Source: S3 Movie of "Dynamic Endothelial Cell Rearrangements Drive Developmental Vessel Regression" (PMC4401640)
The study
The authors examine how endothelial cells, the cells lining blood vessels, behave while young vessel networks are remodelled, using fixed mouse retinas and live zebrafish embryos. As a readout of each cell's axial polarity they use the position of the Golgi apparatus relative to the nucleus.

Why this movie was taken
Fixed retinas cannot show cells moving, so a live embryo was filmed with both structures labelled. It shows an intersegmental vessel sprout in a transgenic Tg(Fli:nuGFP)y7 zebrafish embryo. Endothelial nuclei are green (eGFP). Red is mCherry-GM130, a Golgi marker expressed from an injected plasmid (pT2Fliep-mCherry-GM130); expression is chimeric, so only some cells carry it. No other treatment is described. Single panel, confocal time-lapse. The printed clock runs from 0 to 588 min over 99 frames, so about 6 min per frame. Embryo age at the start, scale and orientation are not given for this movie.

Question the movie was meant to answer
Where does the Golgi lie relative to the nucleus in a sprout's tip cell over time, and how does this relate to the cell's movement, if at all?

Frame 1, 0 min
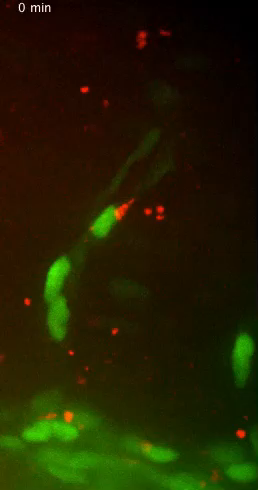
An intersegmental vessel is growing out of an axial vessel, presumably the dorsal aorta, whose crowded endothelial nuclei lie at the sprout's base. In zebrafish, such sprouts climb between the somites in response to VEGF: a tip cell extends protrusions and pulls forward, while stalk cells follow and stay joined to it. GM130 marks the cis-Golgi, which usually sits near the centrosome, where microtubules and secretory traffic can be directed toward one side of the cell. The movie tests whether that side matches the cell's direction of movement; a single frame cannot show whether the Golgi leads, follows or merely accompanies migration.

At the start, the sprout has already left its parent vessel, with three bright nuclei in a row. The leading cell is labelled, and most of its Golgi forms a tapered cluster against the distal face of its nucleus, pointing away from the parent vessel. Faint eGFP strands beyond it are probably cytoplasm in forked tip protrusions. The two abutting nuclei behind it have no clear Golgi label, as expected from chimeric expression, so their polarity cannot be read. Some parent-vessel cells carry Golgi signal too, while isolated spots without a nucleus cannot be assigned. Another nucleus nearby probably belongs to the neighbouring sprout.

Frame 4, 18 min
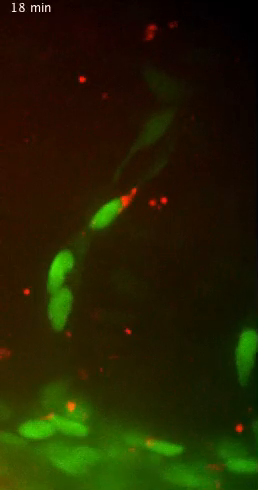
The tip cell keeps its Golgi ahead of its nucleus while the eGFP-faint front changes more than the nucleus moves. The GM130 cluster stays on the distal face throughout, drawn into a taper toward the base of the protrusions, with only a small remnant at the rear. The nucleus becomes slightly slimmer along the sprout axis, perhaps because cytoskeletal forces stretch it or the space around it narrows. It shifts away from the parent vessel, but so do the follower nuclei and nearby spots, so most of this is probably tissue growth or drift rather than migration; the gap to the follower hardly changes.

Farther out, one faint strand broadens progressively into a wide end on a thin stalk, and this end gains ground beyond the shared shift. It could be tip-cell cytoplasm moving into a favoured protrusion, but a compact body trailing a thin tail could equally be the nucleus or cell body of a second, weakly labelled cell, and refocusing could add to it. Forward Golgi polarity therefore already exists before clear nuclear advance, but this does not show that the Golgi directs anything.

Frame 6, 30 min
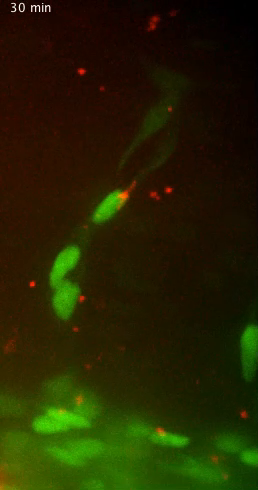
The tip cell stays polarised toward the sprout front, but its Golgi and nucleus now sit closer together. The GM130 cluster, previously just ahead of the nucleus, comes to overlap its distal end and flank, leaving only a thin thread pointing toward the protrusions. The nucleus may be pushing forward beside the Golgi, or the Golgi may have settled back along it; a slight rotation of the cell could look the same. Either way, the axis has not reversed. The nucleus still makes no clear advance of its own, because followers and surrounding spots shift about as much.

The second, thinner strand fills in and curves up to meet the broad end of the first, so the front now resembles a loop. The Golgi points along this thinner strand, which makes it the more secure tip-cell protrusion; the broad end may be another of its branches or a weakly labelled cell lying against it. The broad end gains little beyond the shared shift, so its earlier advance has slowed.

The rearmost follower nucleus becomes broader while the one ahead stays bent and tilts toward the tip, perhaps under changing tension or crowding. A GM130 spot beside the rear nucleus cannot be assigned.

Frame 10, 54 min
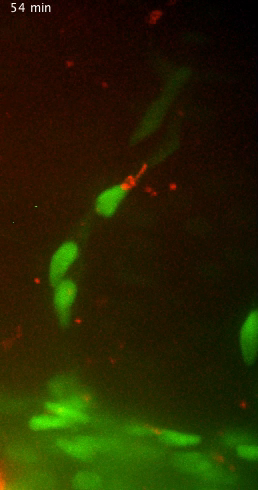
The tip cell re-establishes a clear Golgi-first arrangement, mainly by moving its Golgi forward relative to its nucleus. GM130 leaves the nuclear flank by 42 min, gathers into a compact, briefly ring-like cluster at the distal pole, and sends a lengthening thread forward beyond the shared tissue shift. The earlier overlap was therefore temporary. The nucleus becomes shorter and pear-shaped, narrow toward the Golgi; its rear draws in while its front gains little, suggesting altered mechanical load or a slight rotation rather than clear migration.

The Golgi thread lines up with the second, thinner strand, which widens near its base, as if the organelle were being pulled into it, probably along microtubules. The broad distal body loses its thin stalk and its rear end moves outward, while the area it covers hardly changes. One connection of the tip cell may be retracting or leaving focus, but a compact body drawing in its tail also fits a separate, weakly labelled cell moving ahead.

The rear follower nucleus tapers toward the parent vessel while the nearby GM130 spot moves across it; ownership remains uncertain.

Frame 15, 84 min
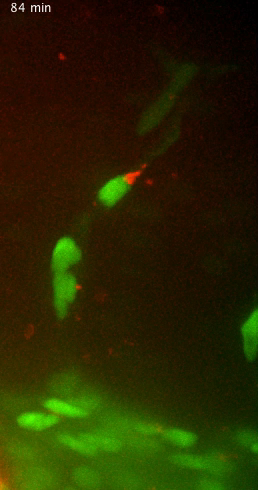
The tip cell keeps its Golgi-first polarity while the organelle compacts again. The GM130 thread reaches farthest at about 60 min, then shortens and thins, leaving a dense wedge capping the distal nuclear pole by 84 min. Its leading end gains almost nothing while nearby spots shift outward, so the thread has drawn back relative to tissue. Probably Golgi ribbon extends and recoils along microtubules without reversing the cell's axis. The nucleus becomes more oval but still moves little beyond the shared shift.

The strand beyond the Golgi narrows and stays in place, so Golgi elongation did not lead to lasting widening there. Fine processes become visible at the far front, consistent with continued filopodial probing. The broad distal body has no visible stalk, keeps its area and contains a small GM130 spot, so a separate cell remains at least as likely as a part of this tip cell.

The follower nuclei press together; the front one shortens and bulges to one side, suggesting crowding or changing load, with no sign of division.

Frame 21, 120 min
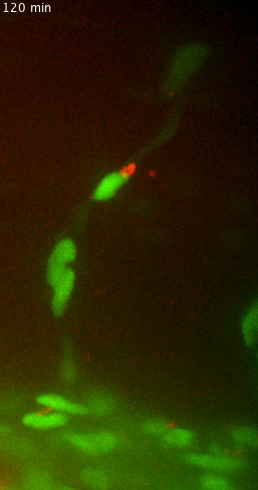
The tip cell remains polarised Golgi-first, and its Golgi compacts further without an obvious step forward by the nucleus. The GM130 thread lengthens only slightly at 90-96 min, far less than at 60 min, then shortens by 108 min and gathers into a lobed, open-centred cluster at the distal nuclear pole. The ribbon therefore changes length within a stable axis, probably along microtubules, although this extension is too small to count as a second full cycle. The nucleus becomes slimmer as its rear tapers toward the followers, probably under axial tension or confinement; a tiny GM130 remnant persists there.

The broad distal body shortens and widens, its rear end moving outward more than its front, with no loss of area. It now lines up with the strand leaving the Golgi. It behaves like one compact body changing shape, such as a nucleus or cell body drawing up its rear, rather than cytoplasm gathering ahead; overlap with the tip cell's strand leaves its owner open.

The followers remain pressed together with a deeper notch between them. At the sprout base, a dim eGFP body that had lain over the parent vessel becomes tapered toward them, perhaps another cell entering the stalk or coming into focus.

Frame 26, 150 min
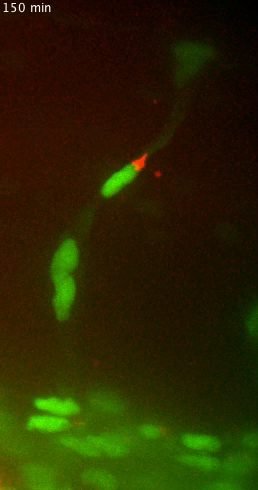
The tip cell keeps its Golgi-first axis, and its nucleus now makes a small forward gain. It lengthens along the sprout, its distal end gaining more than its rear, and it shifts slightly farther than the followers and nearby spots. This suggests the nucleus is being drawn into the narrow front, though slight rotation is possible.

The Golgi completes a full extension: GM130 looks split at 126 min, forms a beaded thread reaching forward along the strand at 138 min, then recoils into a pointed cap by 150 min. The rear remnant disappears. Brief bright fragments behind the nucleus, seen only at 144 min, are not evidence of reversed polarity.

The broad distal body flares into a triangle with little forward gain. Its small GM130 spot is now beside the strand behind it, so the spot does not settle whose body this is.

At the sprout base, the dim tapered body leaves the parent vessel and climbs the stalk. It is a slim spindle below the followers at 126 min, lies beside the rear follower at 132-138 min, having covered more than a nuclear length in under 20 min, and is lost behind the bright nuclei by 144-150 min. This fits a weakly labelled cell, or its nucleus, entering the sprout, which supports my earlier suggestion.

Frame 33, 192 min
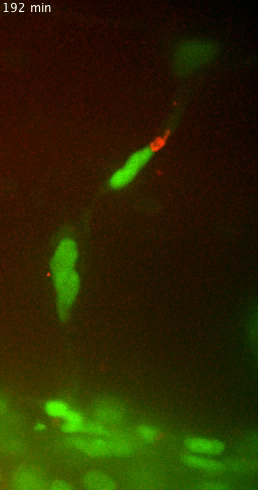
The tip cell now makes a clear Golgi-first advance. Its nucleus moves outward while the followers and nearby spots stay almost still, so this is migration relative to tissue, not shared drift. The GM130 front gains quickly until about 168 min, when some Golgi still trails along the nucleus, then slows and regathers with a short thread ahead. The distal nuclear end follows, the rear gains less, and the nucleus lengthens and develops a waist, probably under traction and confinement. The cytoplasm behind thins, while the broad distal body barely moves, so the nucleus closes on it. The sequence fits Golgi-led polarity but does not prove it drives movement.

The small GM130 spot rejoins the strand and remains there, perhaps as tip-cell Golgi material. From about 156 min a dim eGFP cap appears ahead of the front follower's nucleus and stays; it is probably the dim cell that climbed the stalk, now past or beside the followers, though the link through the bright nuclei was not seen.

In the parent vessel, the lower of two neighbouring nuclei sheds a small eGFP-bright fragment by 168 min and slides beneath the other, which tilts and becomes dumbbell-shaped. Nuclear damage or deformation is possible; division is not evident. GM130 shifts from one side of the lower nucleus to the other, but overlap leaves its owner uncertain.

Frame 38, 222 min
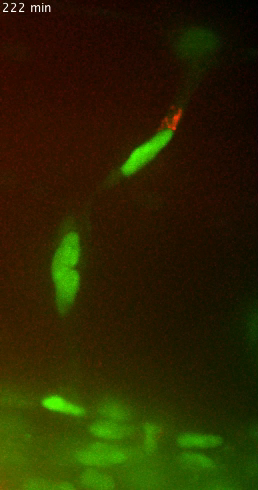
The tip cell continues its Golgi-first migration, advancing in a front-to-rear sequence. Its GM130 cluster gains ground first, most quickly by 198 min, and then slows to a near stop after 210 min. The distal end of the nucleus follows from about 204 min while the rear lags, so the nucleus stretches until 216 min; the rear then catches up beyond the shared tissue shift, and the nucleus shortens and loses its waist. Probably front-directed pulling stretches the nucleus before its rear is released or pushed. The Golgi opens into a loose network but stays ahead, which supports a stable axis, not causation.

The broad distal body rounds up and edges outward, less than the nucleus does. Faint cytoplasm still trails toward the followers, which mostly share the tissue shift, so the sprout stretches between them.

In the parent vessel, the two overlapping nuclei separate as the lower slides along the vessel. The upper becomes a single tapered nucleus, so its dumbbell shape was probably partly overlap. The small fragment fades by 222 min, through clearance or a focus change.

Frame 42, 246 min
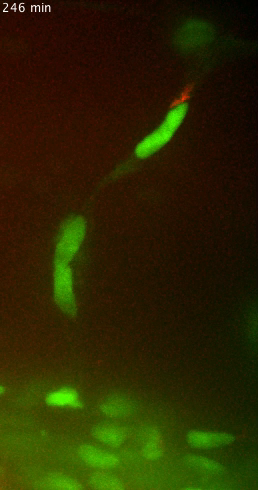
The tip cell keeps migrating Golgi-first, and its nucleus now bends as it enters a turn in the sprout. The distal part swings toward the steeper path while the rear keeps its old slant; the distal end gains more than the rear, so the nucleus lengthens slightly. Both gain more than the shared tissue shift, and the gap to the distal body narrows. This suggests a soft nucleus being pulled or squeezed through a narrow, curved channel.

GM130 advances at a fairly even pace, whereas the nuclear front makes its largest gain by 228 min and closes on it, so the loose network is squeezed into a slim, weaker cluster against the distal pole. The Golgi still leads, but its distance from the nucleus varies during movement.

Cytoplasm behind the nucleus forms a clearer tether to the followers. By 246 min the front follower's nucleus has moved up over most of the faint cap, which still shows as a rim, while the rear one narrows without advancing, so the pair elongates. The front follower may be starting to move too, though refocusing could contribute.

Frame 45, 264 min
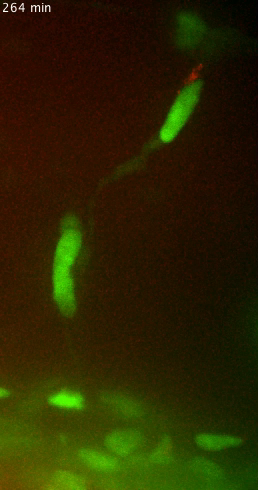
The tip cell keeps migrating Golgi-first, and its nucleus straightens as its rear clears the bend and swings onto the steeper path its front had already taken. The nuclear rear gains nearly twice as much as its front, so the nucleus shortens by about a sixth, while parent-vessel nuclei barely shift. GM130 instead moves in a step, keeping pace with the nuclear front until 252 min, jumping ahead by 258 min, then holding while the nucleus closes in. The Golgi therefore leads in position throughout, but not in speed at every moment.

The tether lengthens behind the nucleus without its lower bend moving forward, as if anchored to the follower or surrounding tissue. It narrows just behind the nucleus and continues faintly along the front follower's flank, suggesting the two cells overlap there.

The front follower's bright nucleus withdraws from the faint distal cap, so my suggestion that this cell was starting to move is weakened, and the cap looks more like a separate dim cell than this follower's front. The notch between followers becomes shallower, probably through sliding, overlap or a focus change.

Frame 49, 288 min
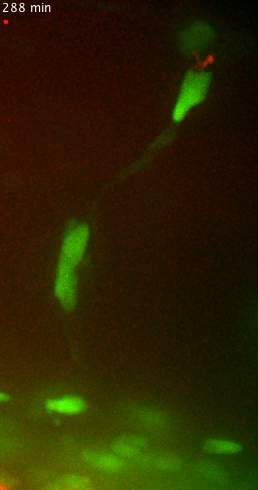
The tip cell migrates Golgi-first, then slows at its front as its nuclear rear catches up. GM130 and the distal nuclear end advance together until about 276 min, then nearly stall; the rear steps forward fastest between 270 and 276 min and keeps gaining, while parent-vessel nuclei shift slightly the other way. The nucleus therefore shortens, and its distal half broadens into a blunt face above a narrow rear. Probably rear contraction is pushing it against a resisting front, or it is entering a wider space; rotation could contribute. GM130 reorganises too, from a streak into a rod and then, from 282 min, two diverging arms near the distal body. This may reflect pull toward more than one protrusion.

The tether's bend straightens and leans toward the tip, as expected under tension, so the bend I called anchored was not fixed. The front follower's nucleus leans toward this tether while the rear follower moves up, shortening the pair. They may be starting to follow, though overlap or refocusing remains possible.

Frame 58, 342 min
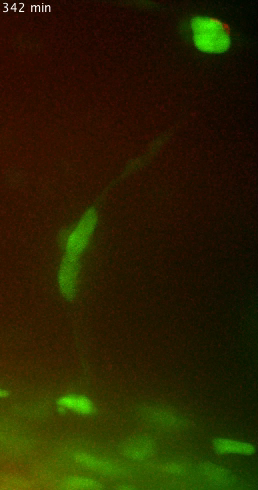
The tip cell drives its nucleus up to and over the dim distal body, then nearly stops. The rear makes its largest gain between 300 and 306 min, while the front is already slowing, so a wedge-shaped nucleus rounds up and broadens. Probably rear contraction delivers it into a wider space where confinement is released; rounding before mitosis is possible, but no division is seen. The dim body is not filled by the nucleus: it slips to one side and persists there at about its earlier brightness through 342 min. It is therefore more likely a neighbouring, weakly labelled cell than this cell's empty front, though displaced cytoplasm remains possible.

The nucleus also overtakes the gap to its Golgi: the two GM130 arms collapse onto its distal face, then flatten along one distal corner by 342 min. Polarity remains forward, but the lead is minimal once movement slows.

The trailing tether thins to invisibility behind the nucleus after 300 min, and a GM130 spot stays near its end, perhaps Golgi left in a very thin link. Detachment cannot be excluded. Both followers advance slightly beyond parent-vessel nuclei, the front one tilting into the tether, and a strand lengthens behind them, strengthening my suggestion that they are following.

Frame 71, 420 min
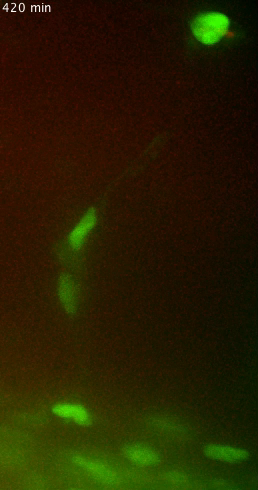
The tip cell has almost stopped migrating, and its polarity turns sideways. GM130 leaves the distal nuclear corner from about 366 min, lies partly across the nuclear face and gathers at one flank. By 396-408 min the nucleus is indented around it; the notch then shallows and the nucleus rounds. Probably the centrosome-Golgi complex is pressing into a nucleus no longer under axial traction. A dim eGFP wedge grows out on the same flank from about 372 min, perhaps a protrusion beside the Golgi, yet the nucleus does not move that way. In zebrafish, leading tip cells join their ipsilateral neighbours to form the dorsal longitudinal vessel (PMC8977097), so this may precede a turn, though rotation is possible.

The follower nuclei separate: the rear one slips back slightly and dims while parent-vessel nuclei hold still, and the front one advances little and shortens. Between them lies a dim eGFP body, earlier visible only as a rim beside the front nucleus, so a third, weakly labelled cell is probably being uncovered. Nuclei are spacing out along the stalk, which weakens my suggestion that both were following. A GM130 spot, if the same one, moves outward toward the tip nucleus, favouring a surviving thin link.

At the sprout base, a parent-vessel nucleus arches until 408 min, then partly straightens, suggesting transient load.

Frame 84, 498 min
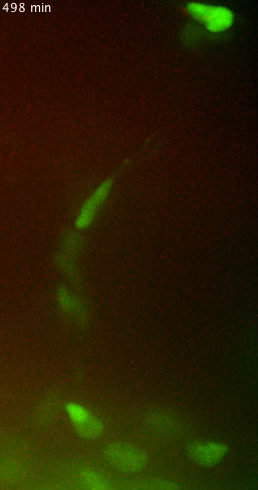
The tip cell swings its Golgi across its nucleus from one flank to the other and elongates sideways toward the new side, completing the turn suspected earlier. GM130 stays mainly on the old flank until about 456 min, with a trace opposite from about 438-444 min. From 474 min a bright GM130 rod lies over the nuclear face and shifts toward the new side by 498 min, while some GM130 sits at a beak growing from the nucleus there. The Golgi thus comes to mark the new direction of elongation, though nuclear rotation could carry it and lateral migration is not yet clear. The wedge on the old flank did not become a direction of travel. A dim eGFP body beneath the nucleus may be cytoplasm or another cell.

The front follower now migrates on its own: its nucleus advances, mostly after 456 min, lengthening into a strand that barely moves, while parent-vessel nuclei gain no comparable distance. This revives my suggestion that it follows; the rear follower slips back and dims, stretching the stalk.

At the sprout base, the arched nucleus bends sharply again, then shortens as a dimmer body emerges beneath it. Its arching was therefore probably partly overlap between two nuclei, weakening my load interpretation.

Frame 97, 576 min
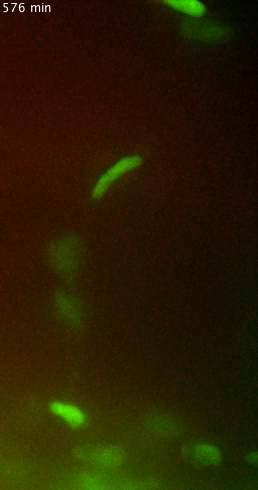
The tip cell now migrates sideways with its Golgi toward the leading side, so the flank marked by GM130 at 486-498 min became its direction of travel. Its nucleus moves steadily toward that side from about 510 min while the front follower moves the opposite way laterally, which rules out shared drift. GM130 stays near the leading beak and along the adjoining nuclear edge but becomes hard to separate from the nucleus as the cell leaves the field. Polarity therefore turned before clear lateral movement, consistent with steering but not proof of it. The dim body stays behind and is uncovered as the nucleus leaves; its size and brightness match the broad body the nucleus met earlier, favouring a neighbouring cell over tip-cell cytoplasm.

The front follower keeps advancing. Its nucleus shortens by 522 min, develops a waist by 540 min, then becomes a slim arc as it enters the strand ahead, probably squeezed along a curved vessel. The dim cells behind do not follow: the upper one rounds up and a gap opens, so the stalk continues to stretch.

At the sprout base, the arched nucleus compacts and its dim partner disappears, supporting overlap.

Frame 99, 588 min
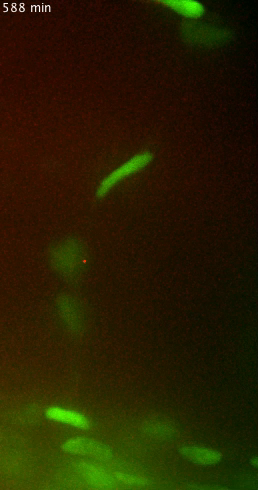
The front follower keeps migrating along the curved stalk. The leading end of its nucleus gains about twice as much as its rear, so the arc lengthens and straightens, probably under front-directed pull as it leaves the bend. The dim cells behind shift slightly sideways but do not climb with it, so the stalk keeps stretching. The follower carries no readable GM130, so its polarity remains unknown.

The tip nucleus edges only slightly farther sideways, with a trace of GM130 still at its leading end by the field's edge. Across the movie, its Golgi mostly led during advance, lost that lead as migration stalled, and switched flank before lateral movement. This links polarity to direction without showing cause.

At the sprout base, the arched nucleus elongates and flattens along the parent vessel, while nearby nuclei sharpen into ovals, so a focus shift probably contributes. A GM130-channel speck beside the upper dim cell appears only at 588 min and cannot be assigned.

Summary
An intersegmental sprout grows as its GM130-labelled tip cell moves its nucleus along a thin strand toward the sprout front, while followers stay behind in the stalk. GM130 shows which side of the tip nucleus the Golgi occupies. From 0 to about 140 min the Golgi sat mostly distal, briefly overlapping the nucleus at 30 min, and extended and recoiled; the nucleus mainly shared the shift of nearby tissue, although its gap to the followers nearly doubled. From about 150 to 312 min the cell migrated, then slowed. Its Golgi led, the nuclear front followed and the rear caught up, probably through front traction and rear contraction, until the nucleus reached a dim distal body. That body persisted beside the nucleus, so it is more likely a weakly labelled neighbour than this cell's front. The tip cell then stalled and rounded. GM130 slid to one flank from about 366 min, lay across the nuclear face at 474-498 min and reached the opposite flank, before clear movement toward that side from about 510 min. In the stalk, a dim body climbed from the base at 120-138 min, probably another cell entering. The front follower began sustained migration after 456 min, and its nucleus became a slim arc; dim cells behind did not climb with it, so the stalk stretched.

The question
Partly answered. In this labelled tip cell, the Golgi lay mainly ahead of the nucleus, toward the sprout front, during advance (0, 84 and 222 min; sustained migration 150-300 min). The lead shrank as movement slowed (342 min) and became lateral during the stall (about 366-456 min), on a flank toward which the cell never moved. GM130 then crossed the nucleus and marked the new leading flank (486-498 min) before clear sideways movement; a trace remained there at 588 min. Golgi position therefore matches direction while the cell is moving, but not its speed, and it did not predict direction during the stall: forward polarity existed before nuclear advance. The movie shows association and, at the turn, order, but not cause. It follows one cell without perturbation, and nuclear rotation or focus could alter apparent positions. If the dim distal body is another endothelial cell, the labelled cell was not alone at the front.

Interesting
1. The Golgi extended and recoiled before sustained migration, reaching far forward at about 60 and 138 min, with a much smaller extension near 90-96 min. It may be repeatedly pulled toward protrusions along microtubules. The two large extensions are clear, the mechanism speculative. Image GM130 with centrosome and microtubule markers, then acutely inhibit dynein or microtubules in tip cells; centrosome loss alone left cultured endothelial cells able to polarise and move, whereas CAMSAP2-stabilised microtubules were needed (PMC5898915).

2. The tip nucleus moved front first, stretched, then shortened as its rear caught up (192-306 min), and rounded on reaching the dim distal body. It may be a deformable load pulled and pushed through a narrow channel. I am confident about the sequence, less about the forces. Image myosin II and lamin reporters, and cut the cytoplasm ahead of or behind the nucleus by laser.

3. Dim bodies share the sprout with the bright nuclei: one climbed the stalk early, and one lay ahead of the tip nucleus and stayed behind when it turned. They may be weakly labelled or out-of-focus cells, and the front follower's sustained migration began only after the tip stalled. Identity and any causal link are unproven. Repeat with a membrane and junction label, then ablate or stall tip cells and measure when followers start.

